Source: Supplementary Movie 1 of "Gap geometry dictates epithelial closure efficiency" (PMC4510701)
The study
The authors make damage-free gaps of defined shape in confluent sheets of MDCK (dog kidney epithelial) cells. The cells grow for 12–18 h around silicone (PDMS) stencils on fibronectin-coated glass (standard loading concentration 20 µg/ml), and the stencils are then lifted off. They study how the surrounding cells behave at the gap edge.

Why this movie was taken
It belongs to the basic description of the assay, with no drug treatment described. Three panels side by side show three gaps with different starting outlines, including parts where the epithelium protrudes into the gap (called positive curvature) and parts where it is concave (negative curvature). Images are phase contrast, with no fluorescent marker; the smooth grey area is the cell-free gap. Coloured dots and lines are added tracks of randomly chosen points on the edge; the colours seem only to tell points apart. One frame every 5 min; no clock or scale bar is visible in the frames supplied.

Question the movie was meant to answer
How does the edge move over time at different points along its outline, in gaps of different starting shape?

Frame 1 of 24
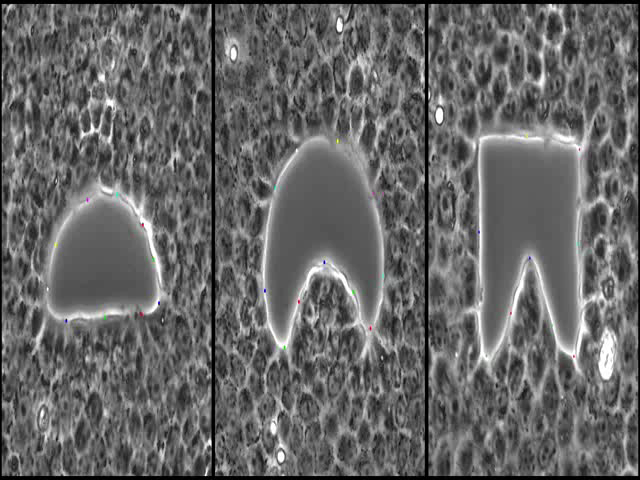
The system is a confluent MDCK epithelium, a sheet of kidney cells coupled by cell-cell junctions, which has just been given free edges. Because the cells grew around a stencil that was then lifted off, the border cells are probably intact, and they face open substrate with no wound debris.

From other epithelia, edge cells are known to advance in two ways. They can crawl on Rac- and Arp2/3-driven lamellipodia that grip the matrix, or they can contract a shared actomyosin cable, the "purse string"; in MDCK sheets crawling is favoured at protruding edges and cables at concave ones (PMC12527913). Cable tension should pull a concave edge into the gap but a protruding edge back toward the tissue, whereas crawling can work at either curvature. Outline shape therefore helps separate the two, although neither actin nor myosin is labelled here.

At this point the epithelium still holds the stencil's shape: a dome, a crescent indented by a rounded tongue of cells, and a rectangle indented by a pointed one, with concave recesses flanking each tongue. The picture is squeezed about twofold sideways, so the dome is really a broad half-disc and the rectangle nearly a square. Most of the border is smooth with a strong phase halo, thickest along one flank of the dome, which suggests thick, steep-sided cells without broad lamellipodia. Along one upper flank of the crescent the halo is weaker, so cells there may already be flattening. Behind the edge the cells remain tightly packed, and the gap floors are empty.

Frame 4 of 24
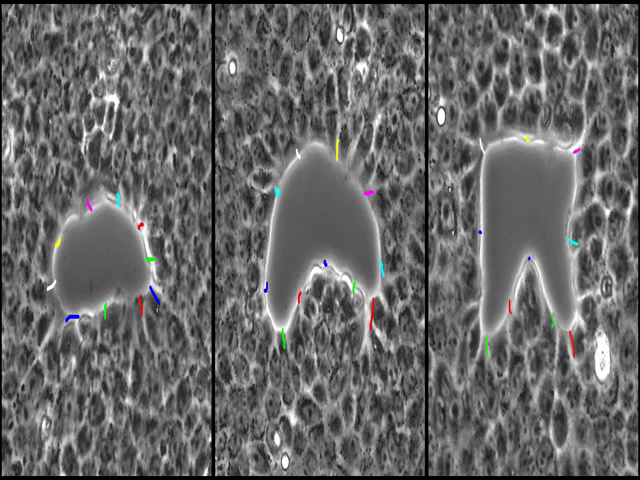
The epithelium has started closing its gaps, and over about 15 min it moves unevenly, depending on edge shape. Cells lining the recesses beside the tongues advance furthest, blunting the pointed ends, and the dome's corners also move inward. The tips of both tongues hardly move. This fits tension along the border pulling concave edges inward, probably through actomyosin, but cells converging from the two sides of a recess could look similar. The crescent's tip slips back by at most about a fifth of a cell, no more than the sheet behind it shifts, and the rectangle's holds; any backward pull at the tips is therefore weak or balanced by adhesion or protrusion.

Curvature is not the whole story. The crescent's weakly haloed upper flank has advanced, with the cells behind it drawn out toward the gap, which supports early flattening and crawling. The dome's nearly straight base moves in unevenly and one cell group bulges from the rectangle's side, suggesting local protrusion, while the opposite side is almost still.

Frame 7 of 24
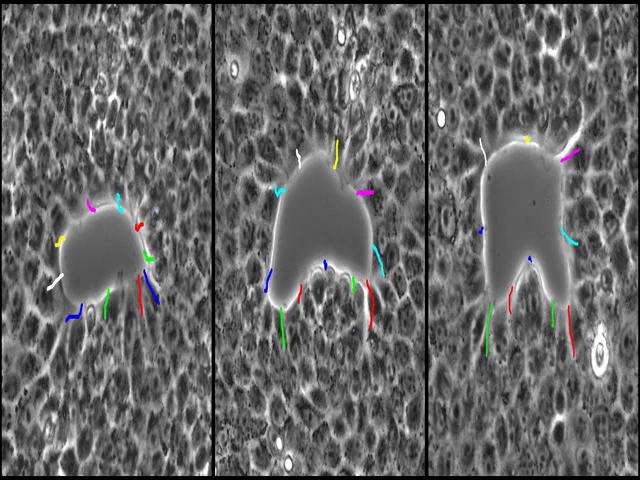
The epithelium keeps closing fastest where its border is concave. Over these 15 min the cells at the ends of the recesses beside both tongues advance at a fairly steady pace, while the tongue tips stay put. Each tongue therefore stands out less because its surroundings catch up, not because it retracts. This still fits contractile tension along the border, with adhesion or weak protrusion probably holding the tips, though crawling within the recesses would also work.

Crawling probably contributes elsewhere. The rectangle's bulging side has straightened as neighbouring cells caught up, and its halo has weakened, suggesting thinner, spreading cells; the strongly haloed opposite side barely moves. At the adjoining upper corner, the border rounds off while a bright band trails into the sheet, perhaps cells being stretched. The crescent's upper flank now pushes out a local lobe, and the dome's base advances with elongated cells behind it, so inward pull seems to reach beyond the first row.

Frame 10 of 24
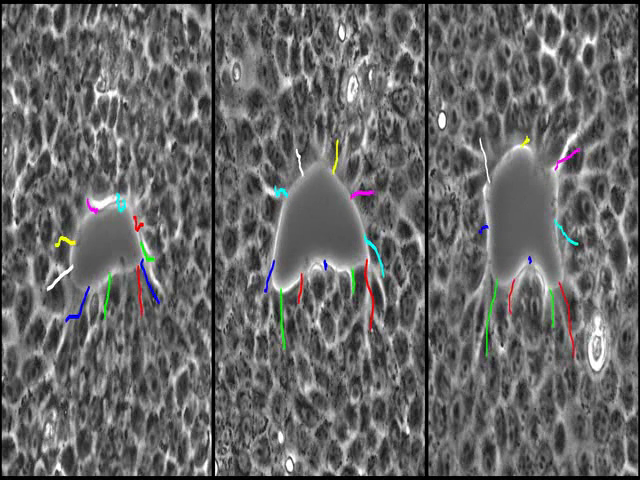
The epithelium is evening out its borders as closure continues. In the crescent, cells at the end of one recess have advanced until they are almost level with the stationary tongue tip, leaving that half of the base nearly straight; the other recess is shallower but persists. Both of the rectangle's recesses keep advancing, with cells behind them drawn into long streaks and the tongue's flanks edging forward, while its tip holds.

The crescent's upper lobe has merged into a smooth flank as its neighbours caught up. Tension along a shared border would produce this smoothing, probably alongside crawling. The rectangle's upper corners move inward, narrowing that end, and its formerly still side now creeps in with a weaker halo, suggesting delayed cell spreading.

The dome's base and one side advance, but its top shifts back and forth with little net gain. A thick bright band there suggests cells thickening or rounding, perhaps by contracting, rather than spreading.

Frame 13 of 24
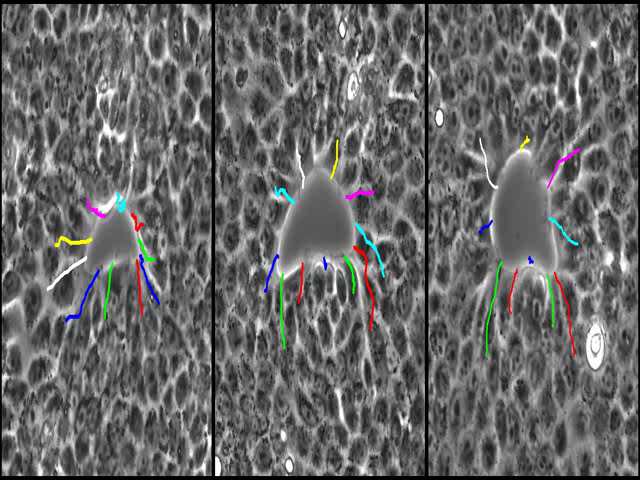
The epithelium has now almost erased the protrusions, by advancing around them. In the crescent, cells from one recess have passed the level of the tongue tip and turned inward along the border; in the rectangle, one recess has drawn level with the tip and the other lags slightly. Both tips have still barely moved. With the border near them now flatter, tension there should no longer oppose advance, so whether the tips start moving will help test that idea.

The rectangle's epithelium has become a smooth arch as both upper corners moved in faster than its nearly still top, the rounding expected if a tensioned border shortens.

The dome shows what shape alone does not explain. One flank and the base sweep inward, while the opposite, fairly straight flank hardly moves, leaving a small triangular gap. The advancing flank has only a weak halo, so its cells are probably spread thin and crawling. The top stays almost pinned, its bright band shortening as one end is drawn inward.

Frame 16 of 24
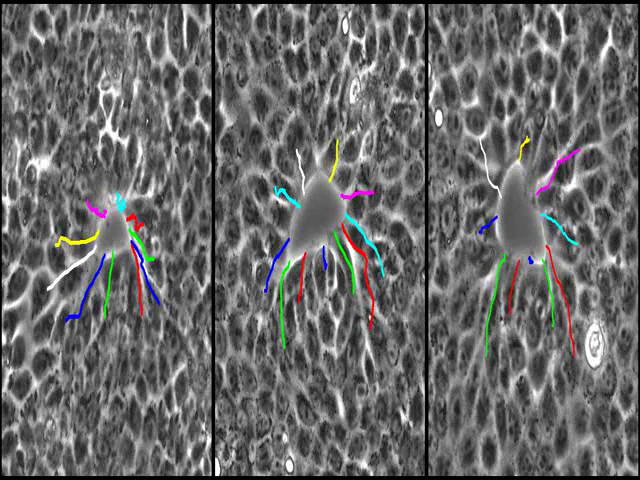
The epithelium now advances around most of each outline, including places that had been held. The crescent's tongue tip has begun moving into the gap, after cells from one neighbouring recess had already passed it. Those cells still lead, so the base now slants. This fits the idea that tension along the border stops opposing a tip once the border there is no longer convex, though pull from faster neighbours or late crawling could also start it.

The rectangle's tip is a useful exception: it stays put although its base is nearly flat and one recess has drawn past it. Release from convexity is thus not immediately enough, and local adhesion probably matters. Its once-still top now moves in and narrows to a point as the flanks converge, with a weakly haloed lobe on one flank suggesting spreading cells.

The dome's formerly slow flank has joined the closure, while its top barely advances and its bright band fades, perhaps as those cells flatten.

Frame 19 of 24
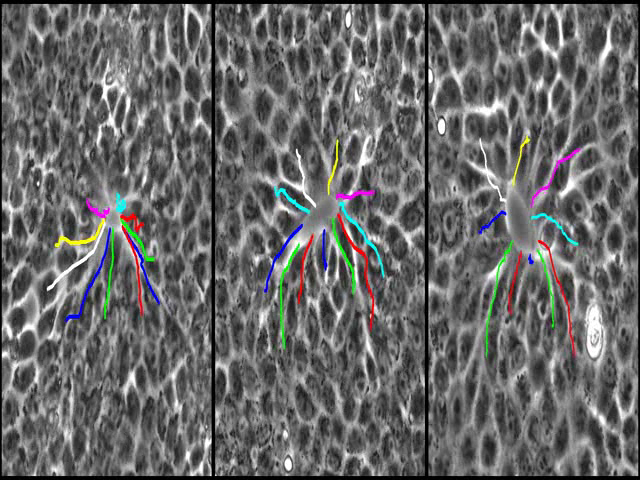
The epithelium has entered late closure, with cells converging from nearly all sides. In the crescent, the border shrinks from a rounded triangle to a small slanted oval. The former tongue tip now advances with its neighbours, and wedge-shaped cells point inward behind them. A shortening ring of border tension would pull harder as the gap tightens, but the halo has faded, so thin crawling cells probably contribute too.

The rectangle's top, slow for most of the movie, now moves in quickly with stretched cells behind it, as expected at a sharply concave end. Its flanks close as well. Allowing for the picture's sideways squeeze, its gap was nearly as broad as tall at 60 min; over these 15 min it narrows to an oblique oval about twice as long as wide. Uniform tension alone should round a gap, so faster crawling on the flanks or uneven resistance probably adds to it. The marked point on its tongue still holds while neighbours on both sides have passed it. The thin border just ahead of it has crept inward slightly, so local anchoring is likely but part of the hold may be the point being left behind the edge.

The dome is almost sealed, mainly by its base and flanks moving toward the nearly fixed top.

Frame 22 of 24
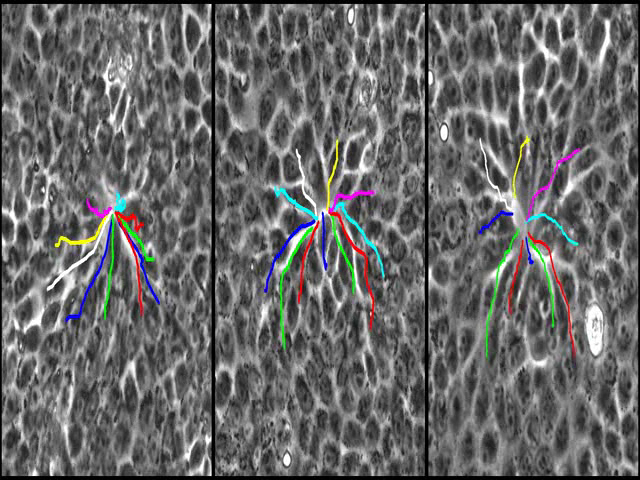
The epithelium is completing closure: opposing edge cells now meet, and their free border shrinks almost to nothing. The dome is sealed or nearly so. The crescent collapses within about 10 min from an oval to a short, slanted phase-bright seam, probably where thick cell edges crowd together, and its remaining opening is barely resolvable. Its edge points converge from all sides, as expected of a tightening actomyosin ring, but they meet along a line rather than at one point, so meeting lamellipodia could also finish the job.

The rectangle lags as a thin oblique slit, whose flanks approach each other while both ends shorten. It does not round up in this last phase, which still suggests crawling or uneven resistance alongside tension.

The marked point on the rectangle's tongue finally moves inward, mostly in the last 10 min, so the hold was temporary. Rising inward pull may have overcome local adhesion, or those cells began crawling late. Cells around the closure sites remain drawn out toward them, so the sheet has not yet visibly relaxed.

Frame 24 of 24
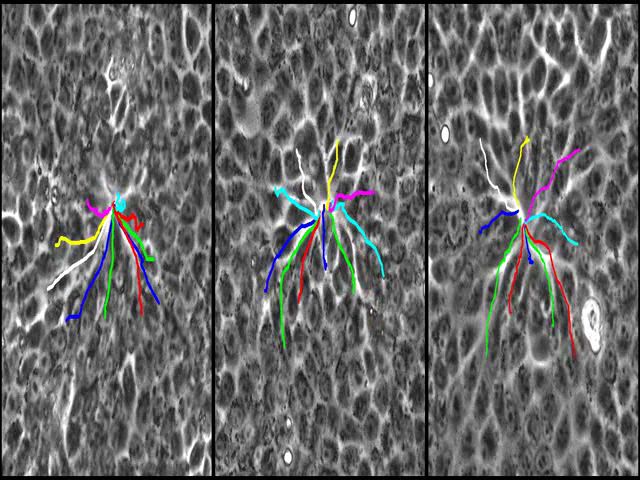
The epithelium has now closed the last visible gap. The rectangle's flanks and upper end come together within about 10 min, mostly in the first 5, turning its slit into a short phase-bright seam. In the dome and crescent the edge points still draw together by about a quarter of a cell, with the crescent's former tongue tip sliding in furthest, as if the last contacts are being zipped up; the overlaid tracks could hide a tiny remaining opening. The rectangle's flanks meet along the slit, and the crescent also ended as a slanted seam, so crawling or uneven resistance probably acted with cable tension to the end.

Wedge-shaped cells still point at each closure site, so sealing has not yet been followed by visible relaxation or rearrangement.

The completed edge paths answer the movie's question: over nearly 2 h, cells from the concave recesses travelled furthest and curved inward. The crescent's tongue tip ended less than half as far from its start as its recess cells did, and the rectangle's only about a fifth as far, and both moved late. That supports curvature-dependent border tension. The dome's nearly fixed top and the rectangle's long-held tip show that adhesion, crawling or tissue resistance also matters; separating them would need actin and myosin labels or inhibitors.

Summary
The MDCK epithelium closed three cell-free gaps by moving as a connected sheet, probably through lamellipodial crawling combined with contraction of an actomyosin cable along the border. Neither actin nor myosin was labelled.

At 0 min the border cells held the stencil outlines. By 30 min, cells in the recesses had moved far into the gaps while both tongue tips had hardly moved. By 60 min the tongues were almost erased because their surroundings had advanced, and the crescent and rectangle had rounded upper outlines. The crescent's tip had begun advancing by 75 min. By 90 min cells converged from nearly all sides, leaving the dome almost sealed, the crescent as a small slanted oval and the rectangle as an oblique oval that went on to a slit. The marked point on the rectangle's tip moved late, around 95–105 min.

The dome and crescent were sealed or nearly so by 105 min, and the rectangle by about 110 min. Weakened halos and drawn-out cells suggest that spreading and pulling both contributed.

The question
Edge movement depended strongly on starting shape. Cells in concave recesses advanced early and travelled furthest, with paths bending toward the closure point (frames 1, 7 and 13). Protruding tips did not clearly retract: the crescent's slipped back slightly, no more than the sheet behind it shifted. They paused, then advanced late (frames 13, 19 and 24). Straighter borders varied: the dome's base swept inward, but the rectangle's top waited until the second half.

The movie answers how the edge moves clearly for these three gaps, but only partly shows that curvature is the cause. The dome's convergence near its almost fixed top shows that local differences also matter. With one gap per shape and no molecular labels, it cannot separate cable tension from crawling. The study's inhibitor movie helps: with Arp2/3 inhibited, a gap of the rectangle's kind rounds to nearly a circle late in closure. Here, with the sideways squeeze of the picture allowed for, the rectangle ended as a slit, which fits crawling acting alongside tension.

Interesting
1. The marked point on the rectangle's pointed tip held about 30 min longer than the crescent's rounded one, even after its neighbours had passed it. Its cells may be more strongly anchored, or slower to start crawling. The delay of the point is clear, but the thin border ahead of it crept in earlier, so the true delay may be shorter, and its cause is uncertain. Replicate tips of graded sharpness, with paxillin and actin imaging and traction force microscopy, would test this.

2. The dome closed off-centre, near a top that gained a little in the first 20 min and then barely advanced. A thick bright band appeared there at about 45–65 min; at the start the thickest border was on the slower flank. Those cells may be contracted, or poorly spread on the matrix. I am confident of the asymmetry but not of its origin. Repeating rotated domes while imaging myosin and fibronectin would separate shape from local variation.

3. Cells several rows back became drawn out toward the gaps and stayed so at closure. Pull may be transmitted through junctions, or rear cells may crawl actively. The picture's sideways squeeze exaggerates the stretch above and below each gap, but cells there do become longer than they were at the start. The mechanism is a guess. Laser cuts behind the edge, mosaic Rac inhibition and longer imaging would test transmission and later relaxation.

